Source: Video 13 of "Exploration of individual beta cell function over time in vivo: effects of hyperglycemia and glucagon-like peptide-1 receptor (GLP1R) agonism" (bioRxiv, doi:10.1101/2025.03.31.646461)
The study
The authors graft mouse pancreatic islets into the anterior chamber of the eye of recipient mice and film calcium in individual beta cells of the same islet over days, in normal mice and in two models of type 2 diabetes.

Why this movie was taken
It is the third session (day 7, after days 0 and 1) on one islet in an anaesthetised Gck KI/+ host on chow diet, 21 weeks after grafting. The host has one disrupted glucokinase allele and mild hyperglycaemia; the donor islet does not carry this change. Beta cells express the calcium sensor GCaMP6f (green, brighter when calcium rises). PA-mCherry (apparently the magenta), fluorescent in scattered cells, gives landmarks for finding the same plane again. The paper says blood vessels appear as dark areas. Single confocal plane, acquired at about 3 frames per second; the printed clock runs from 0 to about 699 s. Blurred frames may have been removed. Scale bar 25 µm.

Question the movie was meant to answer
What does calcium activity look like across the beta cells of this islet at day 7, where does it occur, and how does it change over time?

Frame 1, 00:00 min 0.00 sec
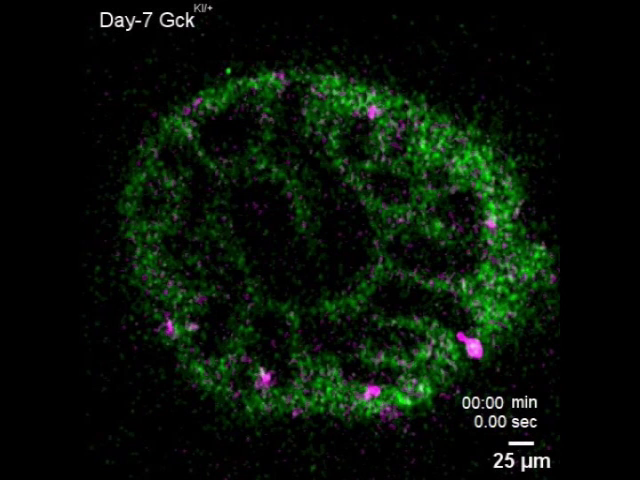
This is a mouse islet living in the eye of a mildly hyperglycaemic host, its beta cells packed between blood vessels that deliver glucose and carry insulin away. In beta cells generally, glucokinase sets the rate of glucose metabolism; rising ATP closes KATP channels, the membrane depolarises, and calcium enters through voltage-gated channels to trigger insulin release. Gap junctions pass the depolarisation between neighbours, so calcium often rises in waves or synchronous pulses. Here the glucokinase defect belongs to the host, so donor beta cells with intact glucokinase are responding to an abnormal glucose environment. The recording asks which cells fire, how often and how far activity spreads.

At this moment the islet appears quiet or only weakly active: GCaMP6f gives a dim, grainy signal throughout the beta-cell tissue. Only a small patch on the lower rim, between two PA-mCherry landmarks, looks brighter, and one noisy frame cannot make it a calcium transient. The rim, especially one flank, is brighter than the thin cords inside, but a single frame cannot separate higher resting calcium from more sensor or better optical access. Large dark spaces divide the cords; most are probably vessels, though the broad central ones may include poorly imaged tissue. The few bright PA-mCherry cells are position landmarks and do not report activity.

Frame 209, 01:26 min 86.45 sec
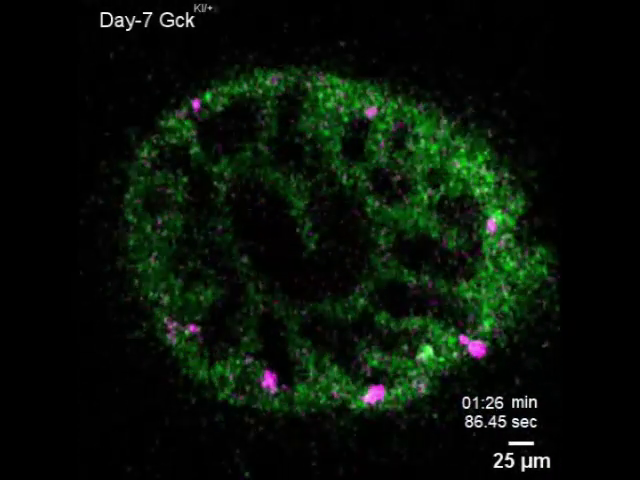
The islet stays mostly quiet for these first 86 s, with no wave or synchronous calcium pulse. GCaMP6f remains dim and even along the rim and inner cords. Gap-junction coupling would be expected to spread a strong depolarisation, so most beta cells are probably below the threshold for firing together; single-cell pulses of a second or so could still be hidden in the noise.

The exception is local. Near the paired PA-mCherry landmark, a spot about one beta cell wide (roughly 15 µm) is visible from the first seconds, flickers, and becomes steadier after about a minute, while its neighbours stay dim. It may be a single cell with raised calcium that does not recruit its neighbours, although high sensor content with slight focus shifts could look similar. The brighter patch on the lower rim flickers on for about 30 s and then fades step by step to less than half by 86 s. Over the same time a neighbouring PA-mCherry landmark brightens, so the islet is probably settling to a slightly different depth rather than ending a calcium transient.

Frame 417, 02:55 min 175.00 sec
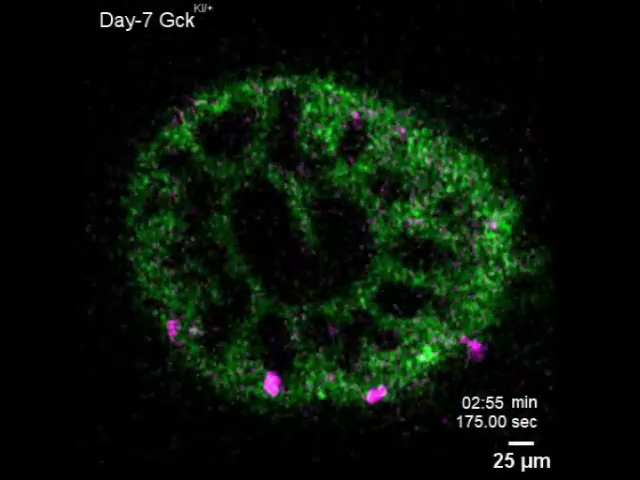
The islet remains below coordinated firing up to 175 s: no calcium rise crosses the rim or inner cords, so coupling between beta cells still has no strong depolarisation to spread, at least in this plane.

The spot near the paired PA-mCherry landmark stays brighter than its surroundings, and neighbouring cells do not follow. It drops out only for single moments, at about 98, 129 and 149 s, when the landmark drops out too. This persistence weakens the idea of a brief transient and fits either sustained raised calcium in one or a few cells, or simply more GCaMP6f there. On the opposite rim, a few cells beside another PA-mCherry landmark brighten for about 3–4 s at 113–116 s and are dim again by 117 s. The landmark stays in view, so this may be a local calcium rise that failed to spread, although small depth shifts brighten the same stretch of rim.

By 175 s the cords look slightly brighter, but several PA-mCherry cells dim or vanish together and the vessel outlines change, so the optical plane has probably shifted and this is not good evidence of islet-wide activation.

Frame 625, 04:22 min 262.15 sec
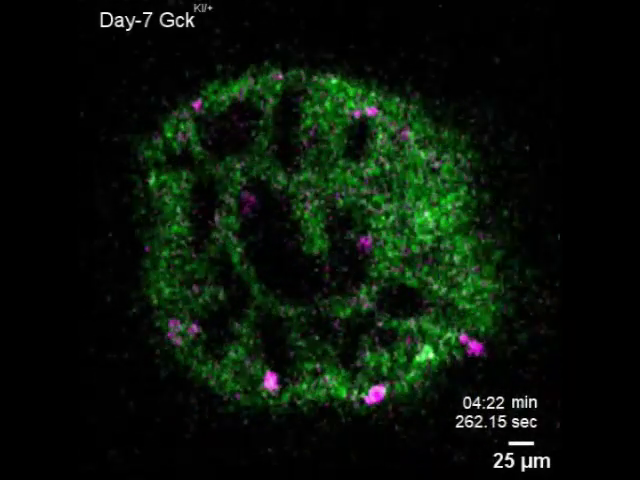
The beta cells still show no coordinated calcium pulse up to 262 s. GCaMP6f stays low and grainy along the rim and cords, with no front moving from cell to cell, so coupled firing remains absent or too weak to see here.

The broader, brighter flank at 262 s is probably different tissue rather than beta cells switching on together: dark spaces between the cords there have filled in, the islet's edge has moved inward, and PA-mCherry cells have appeared beside the central spaces. A bright patch within that flank could be a local calcium rise, but this one moment cannot separate it from newly sampled cells.

The spot by the paired landmark disappears with that landmark at about 233 s and returns with it by 247 s. This loss therefore reflects a changing plane, not falling calcium, and some of the variation noted earlier may too. Its repeated return fits one or a few cells with sustained high calcium or more sensor, rather than a recruiting pacemaker.

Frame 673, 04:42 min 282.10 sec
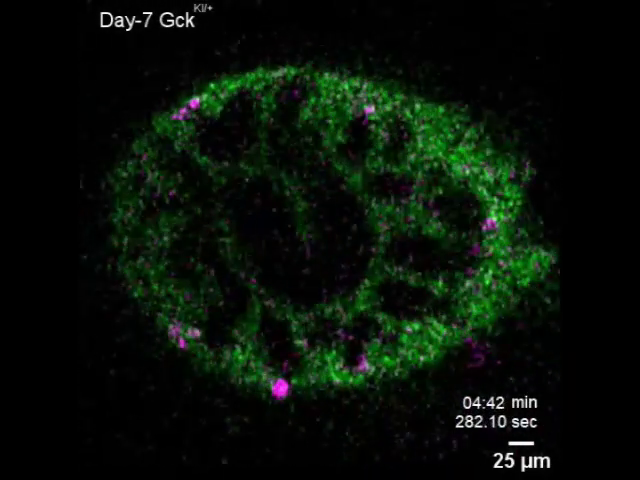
The beta cells still show no wave or islet-wide calcium pulse through 282 s, so this plane still gives no sign that a strong depolarisation is spreading through gap junctions.

The bright flank at 262 s is gone within about 3.5 s: dark spaces reopen between the cords, the islet's edge moves back outward and the PA-mCherry cells beside the central spaces vanish. This supports different tissue entering the plane, probably as the islet moved with the host's breathing, rather than activation of many beta cells.

The spot by the paired landmark persists from 266 to 278 s, then is lost at 282 s as that landmark fades and the central cords thin. Another focus change explains this better than falling calcium. On the flank rim, a small patch beside a single PA-mCherry cell is brighter at several moments from 266 to 278 s. It could be one or two beta cells with raised calcium, or with more sensor, but surrounding cells do not follow.

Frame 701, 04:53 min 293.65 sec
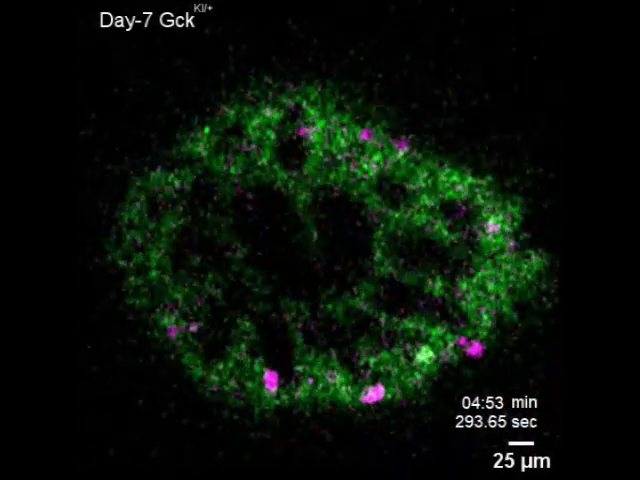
The beta cells remain uncoordinated through 294 s: no calcium rise travels along the rim or cords, so any local depolarisation is still failing to recruit neighbours in this plane.

The filled-in flank returns at 285.6 s and is gone by 288.4 s, again with dark spaces closing and reopening and PA-mCherry landmarks swapping. Such an abrupt repeat strengthens the view that the islet is moving, probably with breathing, and that these cells are not firing as a group. The altered upper rim at 294 s resembles that at 284.6 s, so it too is probably a revisited plane.

The spot beside the paired landmark is back with it by 284.6 s and persists to 294 s, varying modestly while its neighbours stay dim. Reappearing over more than four minutes, it looks less like an oscillating cell than one with steadily high calcium or abundant sensor. It carries some signal in the PA-mCherry channel, but so does the beta-cell tissue in general, in rough proportion to its GCaMP6f brightness. Its mixed look is therefore only weak evidence for autofluorescence.

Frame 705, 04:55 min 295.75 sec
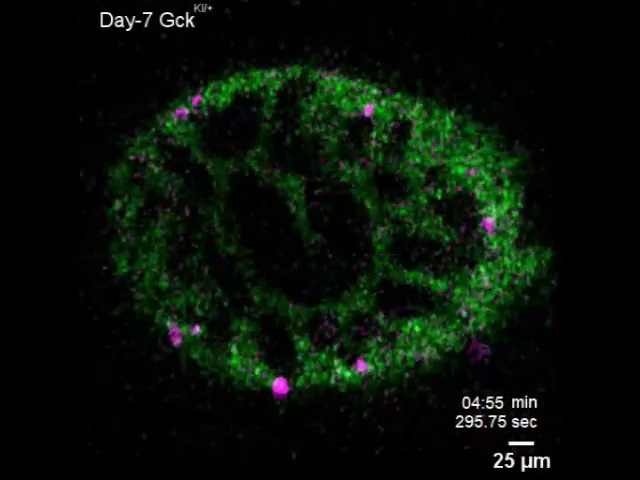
The beta cells still show no spreading calcium pulse through 296 s. GCaMP6f brightness changes abruptly along with tissue shape and landmarks, without a front passing between coupled cells.

At 294.7 s the dark spaces in the flank partly fill in, then reopen about a second later. In that brief state, the PA-mCherry cells on the upper rim match those at 295.8 s, while those on the lower rim still match 293.7 s. One scanned image therefore probably catches the islet at different depths as it moves, which fits breathing and argues further against group activation.

The spot near the paired landmark stays distinct at 294.7 s, although that landmark is already fading, then blends into its surroundings at 295.8 s as nearby landmarks change. It has probably left the plane, though a coincident calcium fall cannot be excluded. The patch around the flank's PA-mCherry cell brightens at 294.7 s and dims by 295.8 s, too entangled with motion to count as a local calcium transient.

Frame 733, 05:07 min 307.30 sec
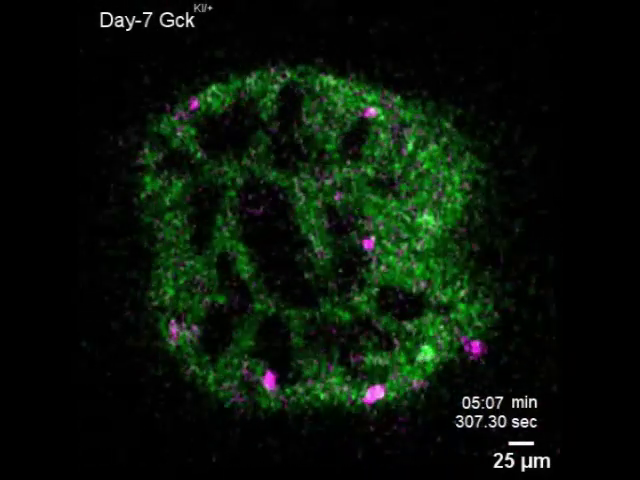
The beta cells still fire no coordinated calcium pulse through 307 s, and from 297 to 304.5 s GCaMP6f stays low and grainy along the rim and cords, with no front passing between neighbours.

The apparent activation of the flank at 307 s is again best explained by movement. Its dark spaces fill, both sides of the islet's mid-region shift inward and a PA-mCherry cell appears beside the central spaces, while the lower-rim landmarks keep their places. One scan probably caught the islet mid-movement, its middle sampled at another depth. A brighter patch within that flank recalls the one at 262 s, perhaps the same sensor-rich or high-calcium cells, though a local transient remains possible.

The spot by the paired landmark is back with it by 297 s and persists to 307 s, so its loss at 296 s was probably a focus change. Its neighbours again do not follow, leaving no sign of recruitment through gap junctions.

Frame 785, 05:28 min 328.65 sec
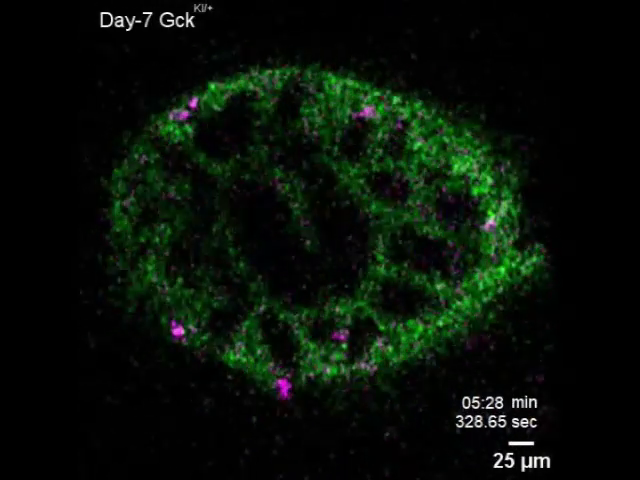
The beta cells still show no coordinated calcium pulse through 329 s: GCaMP6f stays low and grainy along the rim and cords, and no rise passes from cell to cell. The flank's dark spaces have reopened by 311 s, supporting movement rather than activation at 307 s.

The spot near the paired PA-mCherry landmark persists from 311 to 322 s, weakens at 324 s as that landmark fades, and disappears with it at 329 s. The lower rim has moved inward, its neighbouring landmark is gone, and the central cords are thinner, so the cell has probably left the plane rather than fallen quiet.

On the flank rim, a patch a few cells wide brightens beside the single PA-mCherry cell at 322–324 s and is gone from there by 329 s. A local calcium rise that failed to recruit neighbours is possible, but the PA-mCherry cell dims as the patch brightens and returns as it goes, favouring tissue from another depth. The brighter upper flank rim at 329 s is equally ambiguous.

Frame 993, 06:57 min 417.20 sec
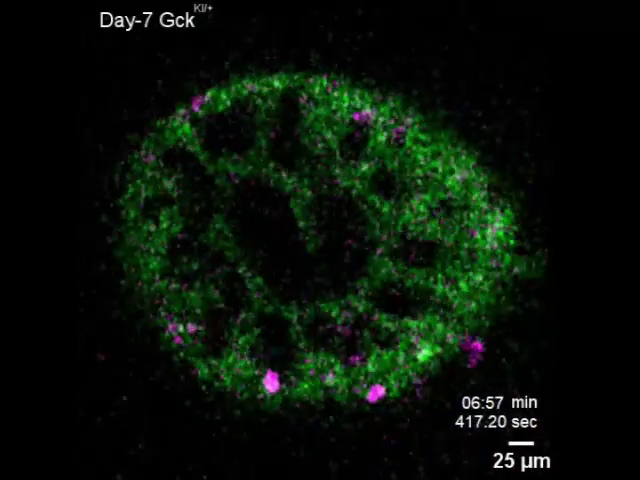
The beta cells still show no coordinated calcium pulse through 417 s. GCaMP6f stays low and grainy along the rim and cords, and no rise travels between neighbours, so any local depolarisation is still failing to recruit the coupled network in this plane.

The spot near the paired PA-mCherry landmark is back with it by about 330 s, confirming that its loss at 329 s was a focus change. It then stays visible except for moments at about 341, 412 and 415 s, when nearby landmarks also fade or vanish. Such persistence without pulses of its own, while nearby cells stay dim, favours steadily high calcium or abundant sensor over oscillation; autofluorescence is possible but less supported.

The flank looks fuller and brighter at 373, 402 and 417 s, but its vessel-like dark spaces shrink and its PA-mCherry cell fades each time; at 388 s both return. The islet is probably alternating between depths, so this is weak evidence for regional activation, although a small calcium change could be hidden beneath the motion.

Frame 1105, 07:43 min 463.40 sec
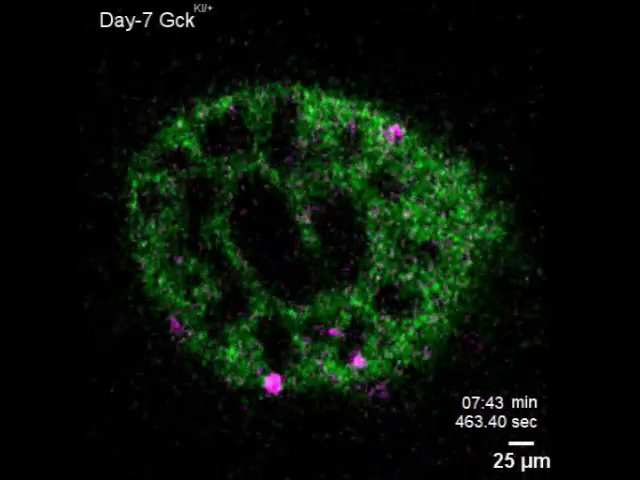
The beta cells still show no coordinated calcium pulse through 463 s: GCaMP6f stays low and grainy, and no front crosses the rim or cords, so the coupled network is still not firing together in this plane.

The flank's vessel-like spaces widen by 432–440 s, with its PA-mCherry cell on the rim, then shrink as the beta-cell tissue looks fuller from 448 to 463 s. That cell vanishes, another appears on the upper rim, and by 463 s the islet's outline is smaller. These changes build up over several seconds and then hold, so the islet has probably drifted to another depth, on top of faster jumps that fit breathing, rather than undergone sustained activation.

The bright spot inside the lower rim, the one followed earlier, is clear at 417 and 440 s apart from brief losses at 420–422 s and a weaker moment near 426 s. It fades from about 447 s and is mostly lost by 457–463 s. The paired PA-mCherry landmark just outside it fades alongside, so the cell has probably left the plane. A patch on the opposite lower rim at 463 s could be a local calcium rise or newly sampled cells.

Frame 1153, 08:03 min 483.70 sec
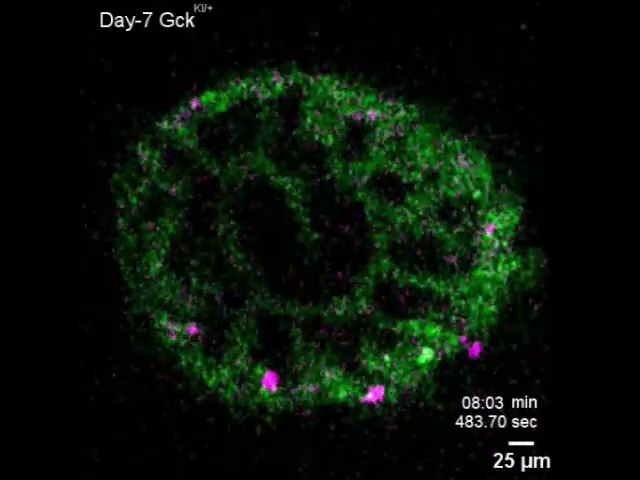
The beta cells still show no coordinated calcium pulse through 484 s, and GCaMP6f gives no rise that travels along the rim or cords.

The bright spot by the paired PA-mCherry landmark has returned. Only a faint patch marks its place until about 480 s, while that landmark is weak and blurred. Both are sharp at 484 s, as the flank's vessel-like spaces reopen and its own PA-mCherry cell reappears. The cell was therefore probably out of focus rather than quiet. A few cells beside it also look brighter at 484 s, but this single moment cannot separate local recruitment from refocusing.

The changed plane began to form near 448 s and lasts until about 480 s, far too long for one breath, yet it reverses completely. The graft or eye probably shifted and then settled back. At 471 and 477 s the lower rim also jumps inward and recovers within a couple of seconds, which does fit breathing. The opposite lower-rim patch no longer stands out by 467 s, so it is weak evidence for a transient.

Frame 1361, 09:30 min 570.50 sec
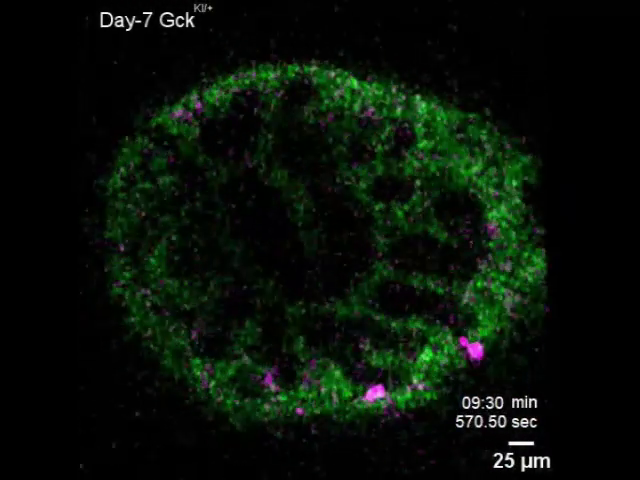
The beta cells still fire no coordinated calcium pulse through 570 s. The evidence is stronger now, because most PA-mCherry landmarks and vessel-like spaces stay recognisable from 485 to 557 s apart from brief jumps at about 491, 512–515, 524–529 and 539 s, so roughly the same cells are sampled while GCaMP6f stays low.

Cells touching the flank's PA-mCherry cell look brighter at about 527 s, but the whole flank is displaced a moment before and again a moment after. At comparable depths they are no brighter than usual, so a calcium rise there is not supported. A better, still weak, candidate lies on the upper rim. A few cells brighten at about 497–505 s and again at 550–557 s for several seconds, the second time while landmarks stay in place, and then dim. Neither rise spreads along the rim. Cells there may fire briefly without recruiting the network, although movement in depth explains at least part of the first rise.

The spot by the paired landmark persists without clear pulses, and the brighter neighbours seen at 484 s become less distinct, giving no sign of lasting recruitment. By 570 s it is weaker but still distinguishable. Other landmarks fade, the islet's outline widens and the central cords thin, so a focus change remains likelier than falling calcium.

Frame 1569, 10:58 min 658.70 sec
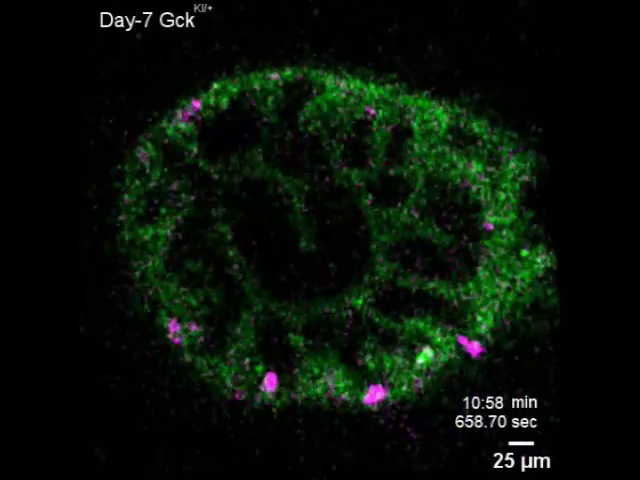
The beta cells still fire no coordinated calcium pulse through 659 s: no rise is shared along the rim or cords. This stretch is poor evidence for quiet, however. From about 570 to 659 s the islet repeatedly changes depth, the flank's PA-mCherry cell flickers in and out, and the flank fills at about 618 s.

One such jump exposes the strongest local signal so far. At 631 s the upper half of the islet is displaced and a compact cluster about 35 µm across, probably several beta cells, glows far above the tissue around it. The same region was two to four times dimmer when similar depths came into view at 397, 437, 461, 469, 524, 529 and 566 s, while the surrounding tissue was about as bright. A local calcium rise just outside the usual plane is therefore likely, though the match in depth is imperfect and one frame cannot give its duration. The adjoining rim is also bright at 602 and 637 s when its edge shifts inward. On the upper rim, a few cells brighten at about 587–595 s and 641 s, perhaps weak transients.

The spot by the paired landmark weakens at times and is nearly lost only around 597–602 s, as the cords thin and other landmarks fade; it is back by 607 s. The paired landmark stays sharp through most of this, so it alone cannot certify this cell's focus. The spot then persists without recruiting neighbours. A tiny bright point on the outer rim at 659 s is smaller than a typical beta cell and seen once, so it is weak evidence for a transient.

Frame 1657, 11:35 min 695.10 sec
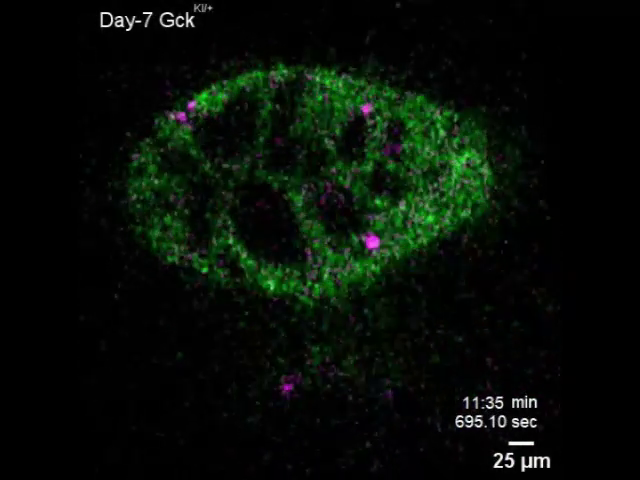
A small group of beta cells probably raises its calcium here, while the rest of the islet fires no coordinated pulse through 695 s. On the upper rim opposite the paired landmark, two to four cells beside another PA-mCherry cell brighten from about 679 to 688 s. They reach roughly one and a half to two times their level at similar depths at 277 and 667 s, and are bright again at 694 s. They lie close to the place where a deeper or shallower cluster glowed at 631 s, so the same local group may be active. The rise stays put: neighbours along the rim do not follow, so the depolarisation does not seem to spread through gap junctions. Part of the brightening follows depth, because the paired landmark fades from about 681 s.

Elsewhere GCaMP6f stays low. From 660 to 679 s most landmarks and vessel-like spaces hold their places, making a slow, islet-wide oscillation unlikely.

The spot by the paired landmark persists, its neighbours do not follow, and the balance between its two channels is unchanged, so sustained calcium or abundant sensor still fits best. The tiny rim point seen at 659 s is gone by 665 s. At 695 s the lower half of the islet, with the spot, drops out of view and a PA-mCherry cell appears beside the central spaces. The islet has probably moved to another depth, so its fuller, brighter flank is not evidence of activation.

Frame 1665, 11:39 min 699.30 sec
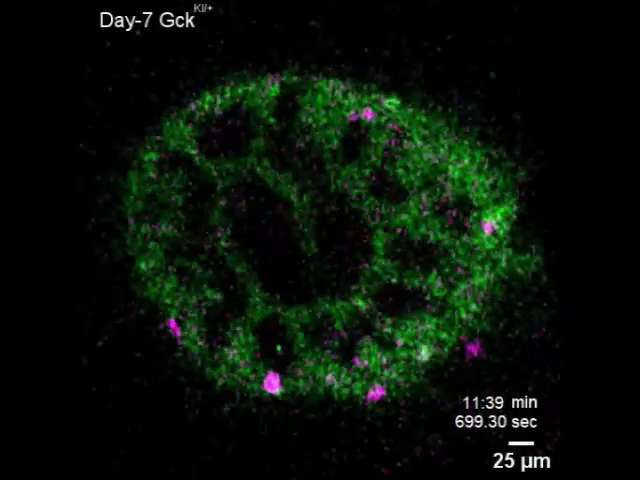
The beta cells end the recording without a coordinated calcium pulse. By 696.5 s the lower half of the islet is back with most of its landmarks, and the flank's dark spaces have reopened, so the loss at 695 s was a brief movement. GCaMP6f then stays low to 699 s, with no front along the rim or cords. The rim cells that were bright at 694 s are dim again by 698 s, which fits the end of a local calcium rise or a small step in depth.

The spot by the paired landmark is back within a few seconds and its neighbours do not follow. Its pale look is not informative, because the tissue around it also carries signal in both channels. Cells beside the flank's PA-mCherry cell are bright at 696.5 and 699 s, but no brighter than at similar depths earlier, so they mark a steadily bright stretch of rim rather than a new rise.

Overall, activity at day 7 looks sparse and local in this plane. Host glucose during filming may have been below the firing threshold, or anaesthesia may have damped excitability, but the movie cannot tell.

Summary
In beta cells generally, glucose metabolism closes KATP channels, depolarisation admits calcium, and gap junctions let neighbours fire together. Here donor beta cells with intact glucokinase, in a mildly hyperglycaemic host, showed no wave or islet-wide pulse from 0 to 699 s. GCaMP6f stayed low and grainy along the rim and cords.

The likeliest calcium rises were local. On the upper rim opposite the paired PA-mCherry landmark, a few cells brightened briefly at 113–116 s and more strongly at 679–688 s. At 631 s, when the islet moved, a cluster about 35 µm across in the same region shone two to four times brighter than at similar depths earlier. Further along the upper rim, weaker rises of several seconds appeared near 500, 555, 590 and 641 s. None spread.

The most persistent feature was a spot about one cell wide near the paired landmark, visible from the first seconds to 699 s. It vanished mainly when the plane or landmarks changed, longest at about 455–480 s, and never recruited its neighbours.

Apparent activation of one flank at 262, 286, 307 and 695 s came with filled-in dark spaces and swapped landmarks. The islet was therefore moving through focus, probably with breathing, rather than firing as a group.

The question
At day 7, in this plane, activity was weak, sparse and local, with no coordinated event. The best sites are the upper rim opposite the paired landmark (113–116, 631, 679–688 s) and, less surely, the neighbouring upper rim. The clearest of these came in the last 70 s, but that is too little to call a trend. The best evidence for quiet comes from 100–200, 300–390 and 485–557 s, when the plane was mostly steady; 448–481 and 570–659 s are poor. Single-cell pulses of a second or so, or rises outside the plane, could be missed.

The same islet was more active earlier: in the day 0 and day 1 movies several groups of rim cells brighten clearly, some more than doubling. A control islet in a wild-type host at day 7 gave about 20 islet-wide pulses in a similar time. One islet per condition, without recorded glucose, cannot show that the host's hyperglycaemia caused the decline.

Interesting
First, the persistent spot sits beside the same landmark in the day 0 and day 1 movies, where two neighbouring bright points mark the place. A feature that steady over a week looks more like abundant sensor or stably high calcium than firing. Autofluorescence is less likely, because at equal GCaMP6f brightness the spot has little or no extra signal in the other channel. A calcium-independent reference and a glucose challenge would separate the rest.

Second, several dark spaces are tens of micrometres wide, far broader than typical islet capillaries, yet keep their shapes whenever the plane returns, and the same pattern is present on days 0 and 1. They could be dilated vessels, or vessels merged with non-beta or poorly imaged tissue. I am sure of their size but not their identity. Intravenous fluorescent dextran and a depth stack, then staining for endocrine and endothelial cells, would test this.

Third, the lack of coordinated firing is unexpected if glucose at the graft was raised. Low glucose during filming, anaesthesia, altered coupling or poor signal could explain it; I have low confidence in any one. In another study with this preparation, a grafted islet in a sham-operated, high-fat-fed host also fell from full waves to inactivity within ten weeks at about 12.5 mmol/L glucose [PMC8397709], so silence need not mean low glucose. In the authors' day 8 movie of an islet in a Gck KI/+ host, calcium swings widely across the islet after Exendin-4 but not after vehicle, so such grafts can still be driven. Measuring glucose during imaging, clamping it upward and then giving a KATP-channel blocker would show what holds this islet back.

